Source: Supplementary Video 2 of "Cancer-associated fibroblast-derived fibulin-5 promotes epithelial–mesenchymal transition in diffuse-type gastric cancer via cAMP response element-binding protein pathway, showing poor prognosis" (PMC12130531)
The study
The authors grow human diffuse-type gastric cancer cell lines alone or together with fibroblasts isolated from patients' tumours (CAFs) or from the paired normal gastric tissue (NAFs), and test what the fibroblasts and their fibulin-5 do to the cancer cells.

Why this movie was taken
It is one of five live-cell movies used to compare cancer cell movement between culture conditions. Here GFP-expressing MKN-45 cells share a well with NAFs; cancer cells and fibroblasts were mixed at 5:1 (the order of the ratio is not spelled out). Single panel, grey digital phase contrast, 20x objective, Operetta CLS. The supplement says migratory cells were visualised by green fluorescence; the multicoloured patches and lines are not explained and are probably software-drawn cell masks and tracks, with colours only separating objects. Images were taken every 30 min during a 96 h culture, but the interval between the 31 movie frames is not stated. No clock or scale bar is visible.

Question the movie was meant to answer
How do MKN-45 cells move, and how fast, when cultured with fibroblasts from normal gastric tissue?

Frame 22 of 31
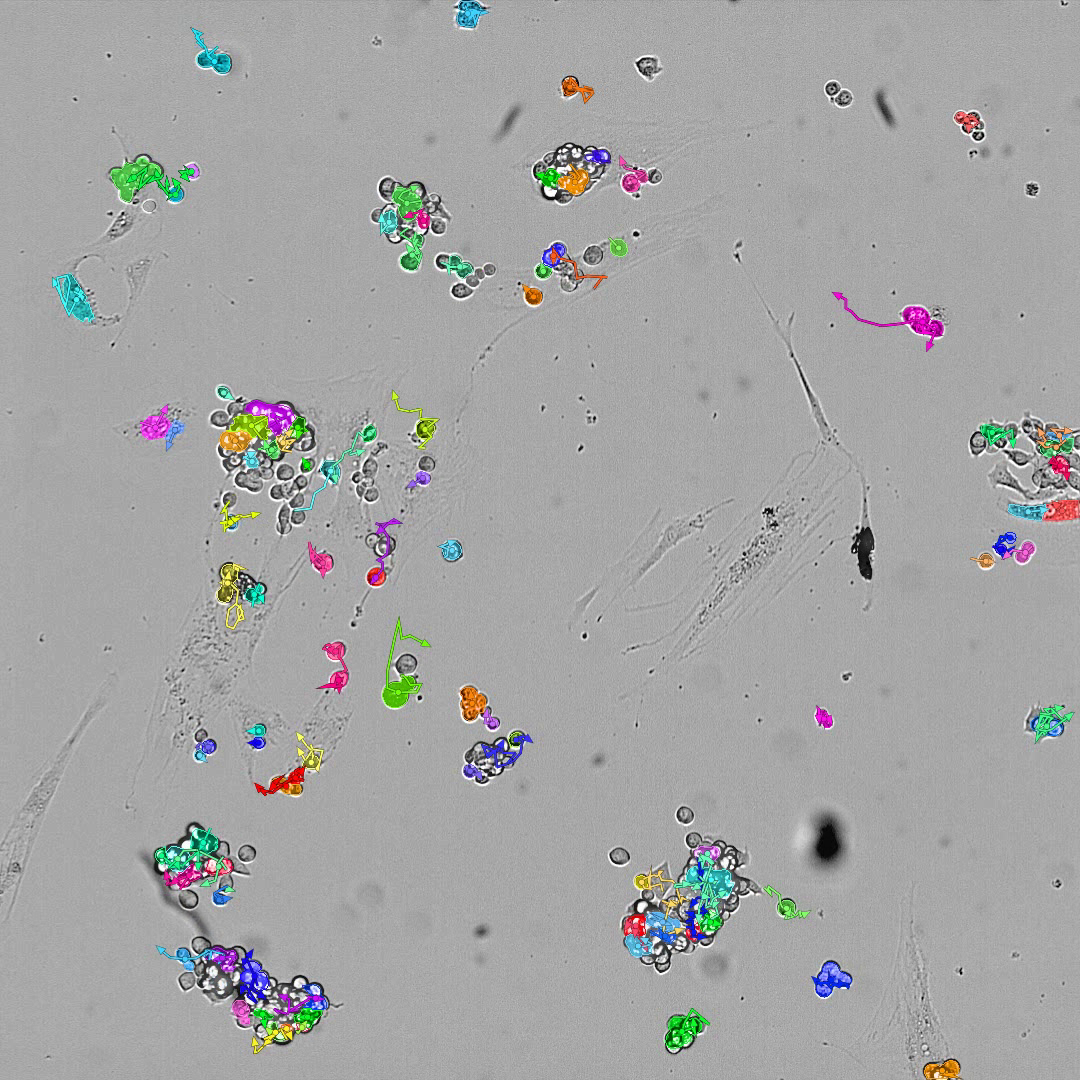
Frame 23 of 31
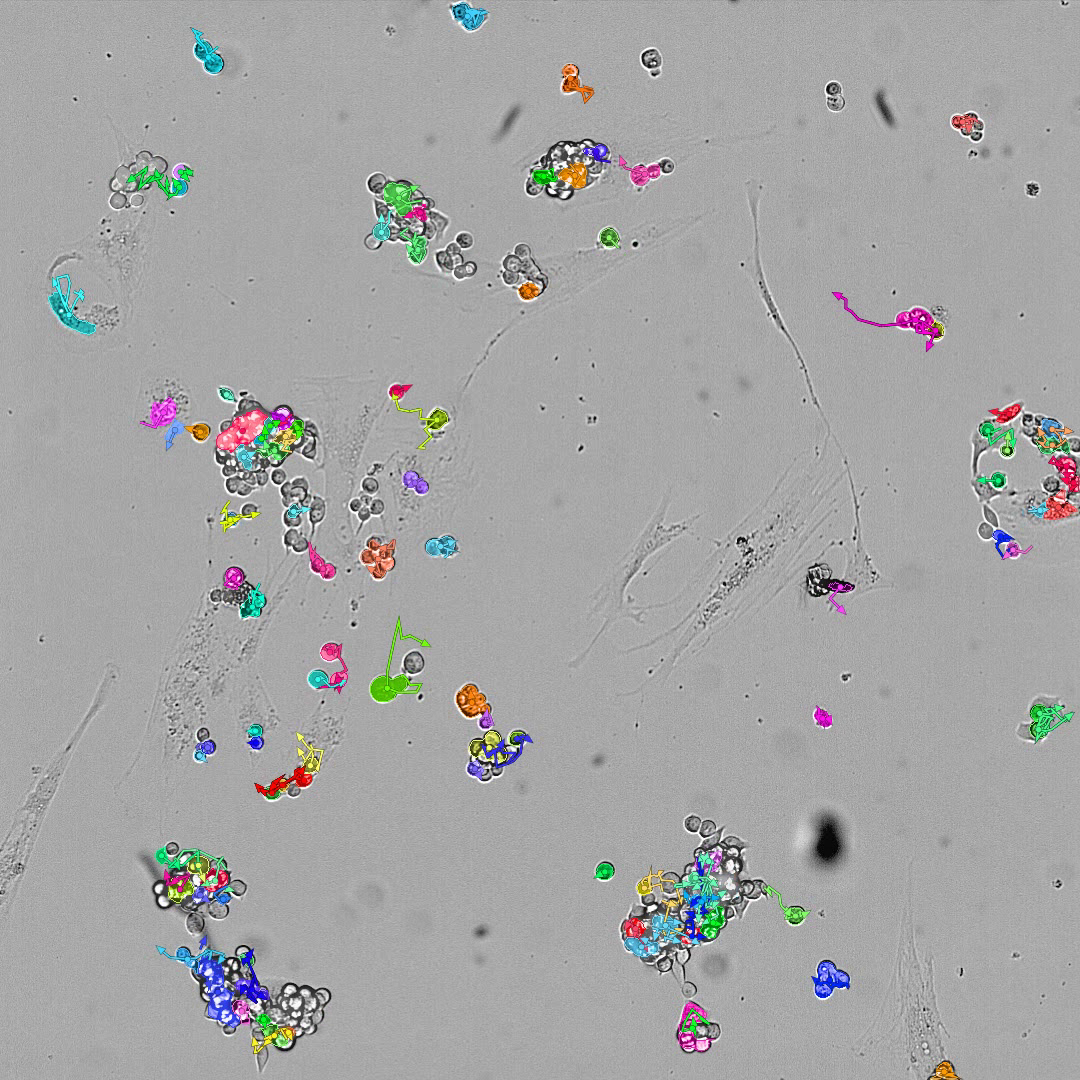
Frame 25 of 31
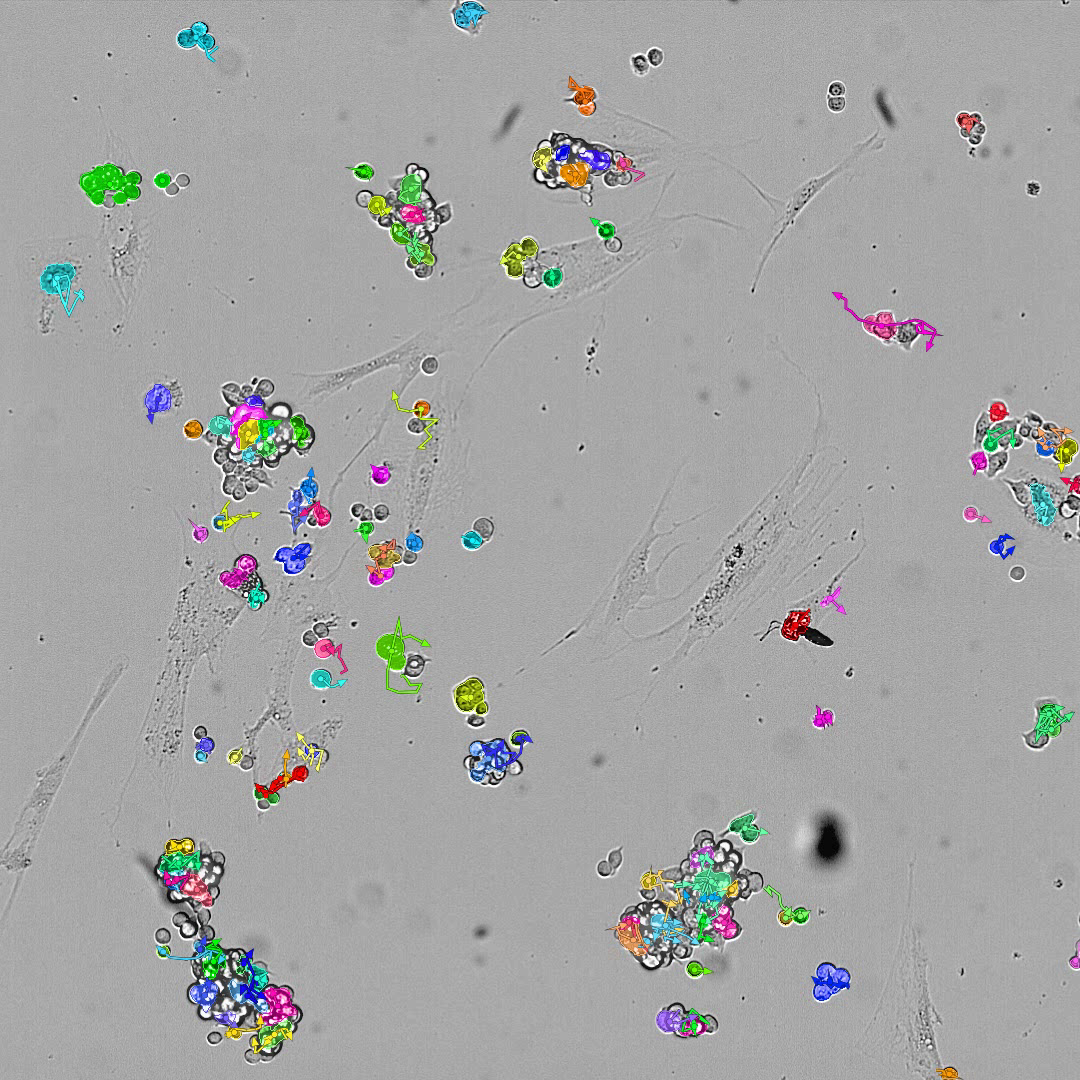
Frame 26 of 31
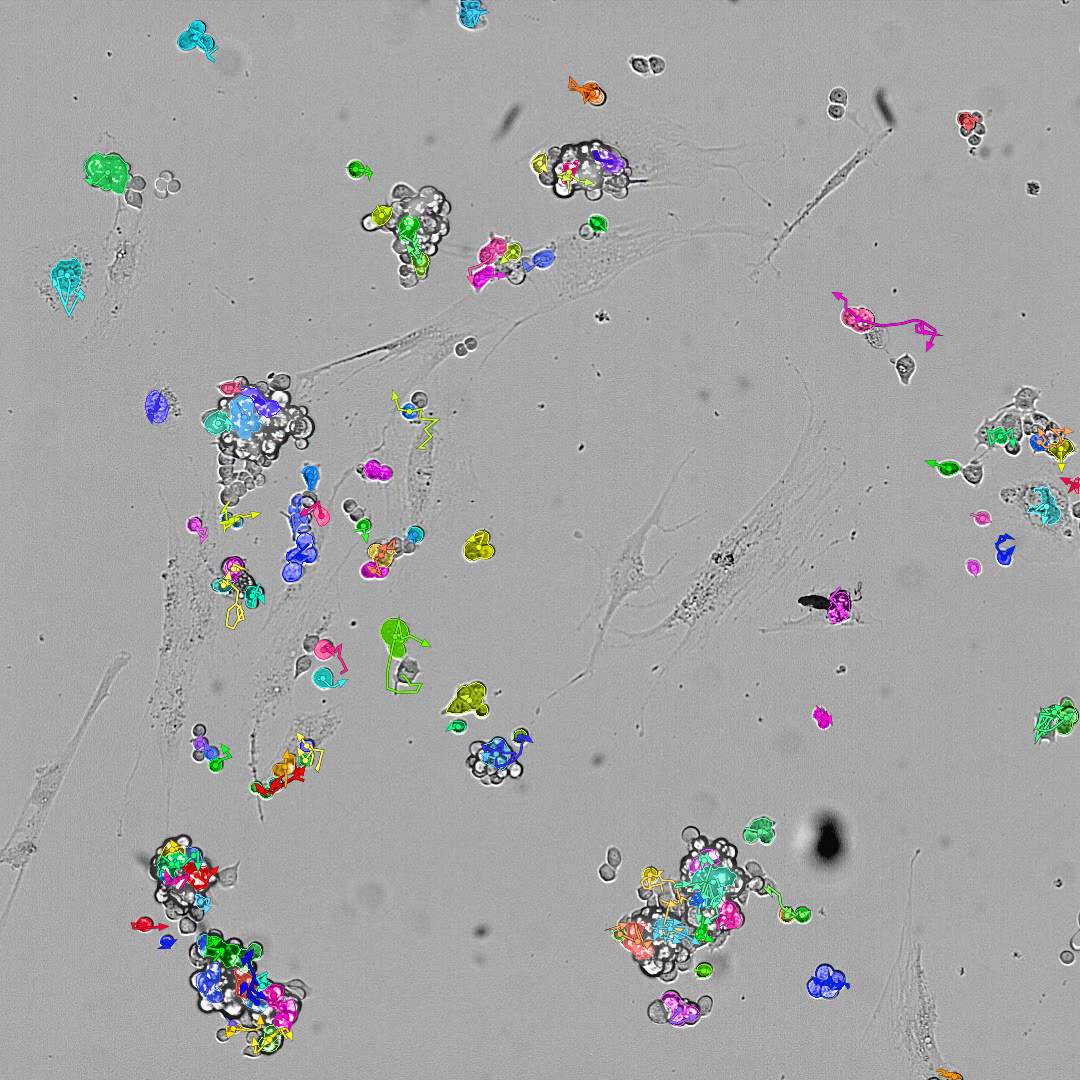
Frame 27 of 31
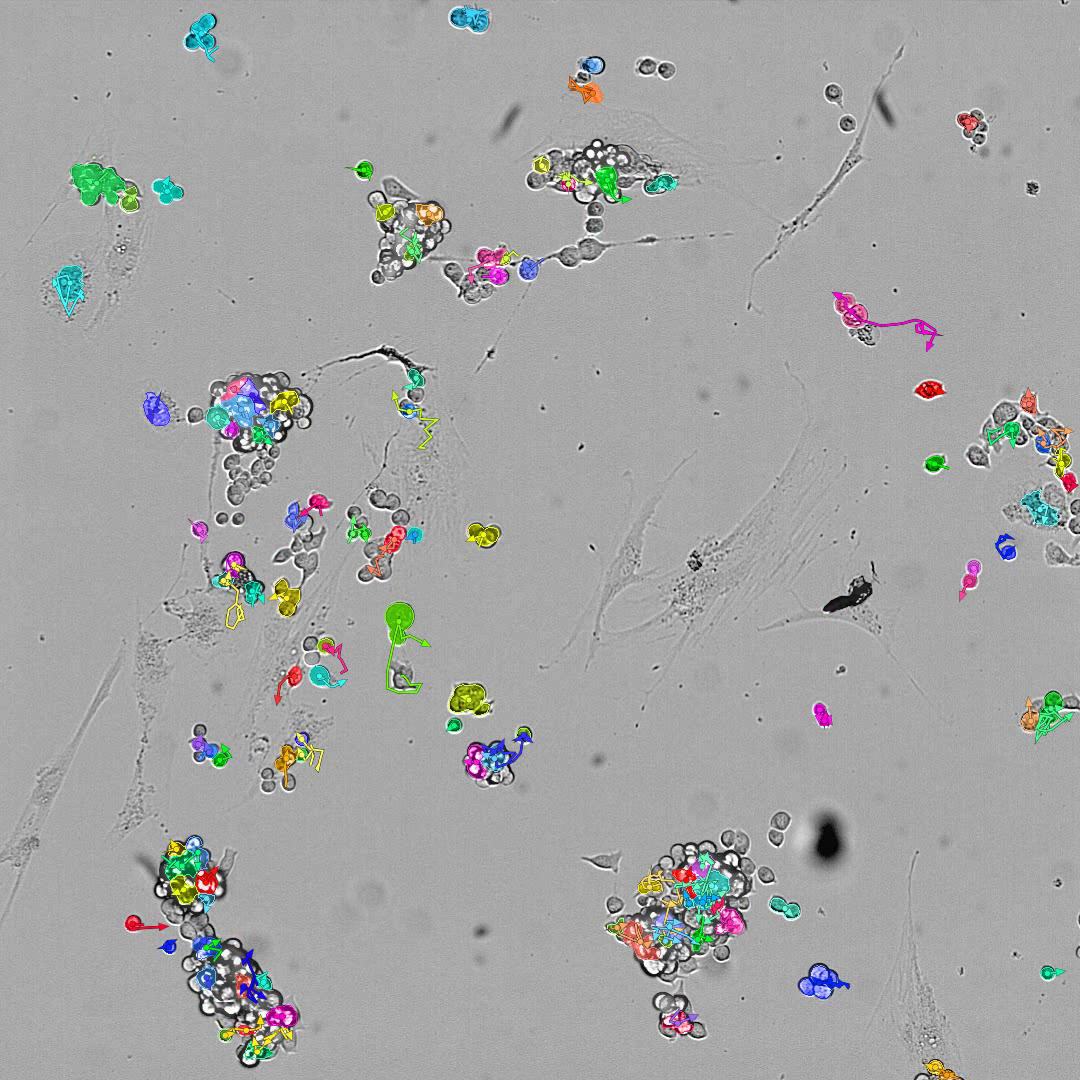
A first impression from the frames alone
A long-static MKN-45 group starts travelling just after a fibroblast passes nearby, and ends nearer that fibroblast. In the frames, the group shows little lasting displacement until about frame 23. At frames 22-24 the slim NAF sends its process up and moves its body through bare substrate several cell diameters away. The group then travels toward that side and by frame 30 lies only a few cell diameters from the NAF's lower end. The notes call this travel independent of visible fibroblast contact, but contact is not the only route. A secreted factor or a matrix trail could act at this distance; fibroblasts are known to leave matrix and retraction fibres as they migrate. One cell left the group in the opposite direction, so simple attraction does not explain everything. This is a single event and could be coincidence.

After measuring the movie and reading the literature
Cancer cell clump travels after fibroblast passes nearby
One small clump of stomach cancer cells that had stayed in place for most of the movie crept about three to four cell widths and split soon after fibroblast processes came near, but most other clumps that fibroblasts came near did not travel and one pair with no fibroblast near it also moved, so this single event does not show that the fibroblast caused it.

The test that would settle cause could not be run: the original 30 min images and any stain for a trail are unavailable. The census that could be run does not support a causal link.

What is seen. One small clump of MKN-45 cells at upper right jiggles in place for 22 frames, never more than 13 px from its mean position. From about frame 24 it creeps left and up, reaching 83 px net by frame 30. The field does not drift. The first reader's timing needs correcting: the nearest sampled fibroblast approach is frame 21, with tips 32-60 px away, and frames 22-24 are 84-101 px. Movie frames are probably about 3 h apart (inferred from 96 h and 31 frames), so a brief touch could have been missed. The clump also splits: one cell is drawn out at frame 24, is tethered at frame 26, and heads down-right while the rest goes left. Directions towards the fibroblast at frames 23-25, and away from the leaving cell or the scattering right-edge cluster, all lie within 35 degrees of the travel, so direction cannot separate these causes.

Comparison. Of 16 MKN-45 groups picked by eye in this movie, 13 were approached by a fibroblast to within about 70 px. Two of these travelled 50 px or more in seven frames: this clump and one in contact with a fibroblast. One of 3 unapproached groups also did: a doublet static for 15 frames jumped 61 px and later returned, with visible fibroblasts about 130 px or more away. Its jump may be passive and is unlike a sustained creep. Two neighbours visited late by the same fibroblast did not travel, but only 2-4 frames of follow-up remained. In Video 5 a pair with no fibroblast visible nearby began moving when it split.

Measurements that keep a fibroblast cue alive: 0 of 20 groups in the fibroblast-free movie reached 50 px (maximum 39), and the clump ended about 20 px from where a fibroblast tip had been at frame 21. In 1 of 4 other movies a group moved along a fibroblast process, with contact.

Known work. The paper plots only mean speed, higher with normal fibroblasts, and does not discuss single passages. Fibroblast tracks, filopodia and contact are published as steering cues for cancer cells.

Judgement (inference): a real movement, most likely a splitting episode in a generally stimulated culture. Cause and mechanism remain untested, and the claim covers this one clump only.

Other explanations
1. Local NAF cue (trail, or process contact missed between sampled frames): about 30%, untested. For: closest approach at f21, about three frames before onset; tip near the endpoint; thin trails persist at f24-30; direction within 13-25 deg of the NAF body at f23-25 (chance 7-14% each, frames chosen afterwards, 45 deg at f22). Against: no trail seen under the first half of the path; only 2 of 13 approached groups travelled, 1 of them by contact; one cell left the opposite way.
2. Soluble attraction to the NAF: about 7%. For: direction. Against: the opposite-going cell, slowing as it nears the NAF, few responders.
3. Push from the separating cell or from the scattering right-edge cluster: contained in the leading explanation; 32 and 35 deg from the travel direction, so not separable from rivals 1 and 2.
4. Drift, focus or overlay artefact: about 3%. Registration is stable and cell outlines move. The drawn track shows its whole path in advance and cannot be used for timing.

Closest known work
Nearest: PMC10431708 (passages read): migrating fibroblasts leave stable membranous tracks that steer cancer cells adhering to them. Same: fibroblast passes, cancer cells then move. Differs: track contact shown there; none seen under the start of the path here. Left as new: only one untested event with a normal fibroblast and an MKN-45 group without visible contact.
PMC10523461 (passages read): CAF filopodia transfer ROR2 to AGS gastric cancer cells and promote polarised migration. Differs: contact-based, CAFs.
PMC4546468 (passages read): colorectal cancer cells elongate and move only in contact with living fibroblasts; conditioned medium and deposited matrix failed. This speaks against a non-contact cue, in other cells.
PMC6115420 and PMC4028202 (not opened; abstracts): CAF HGF, and normal fibroblasts, promote gastric cancer cell migration or invasion. Differs: bulk effects.

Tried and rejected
Withdrawn after re-check: (a) that the same NAF came at least as close to the rosette; by hand its tip came about 45-50 px from the rosette at f28 and about 10 px from the doublet at f26, while the mask gave 158 and 78 px because it misses thin processes. Also, only 2-4 frames of follow-up remain, so these two non-travellers (maximum 11 and 15 px in seven frames) are weak evidence. The doublet did separate, with its lower cell shifting about 20 px. (b) that unapproached groups never moved; the track break had hidden the doublet's 61 px jump.
Also rejected: pooled automatic displacement percentiles for the co-cultures, since several top movers were fibroblasts or linking errors. No formal permutation test was run; groups are few and were selected by eye. A search for MKN45 motility near fibroblasts found nothing relevant.

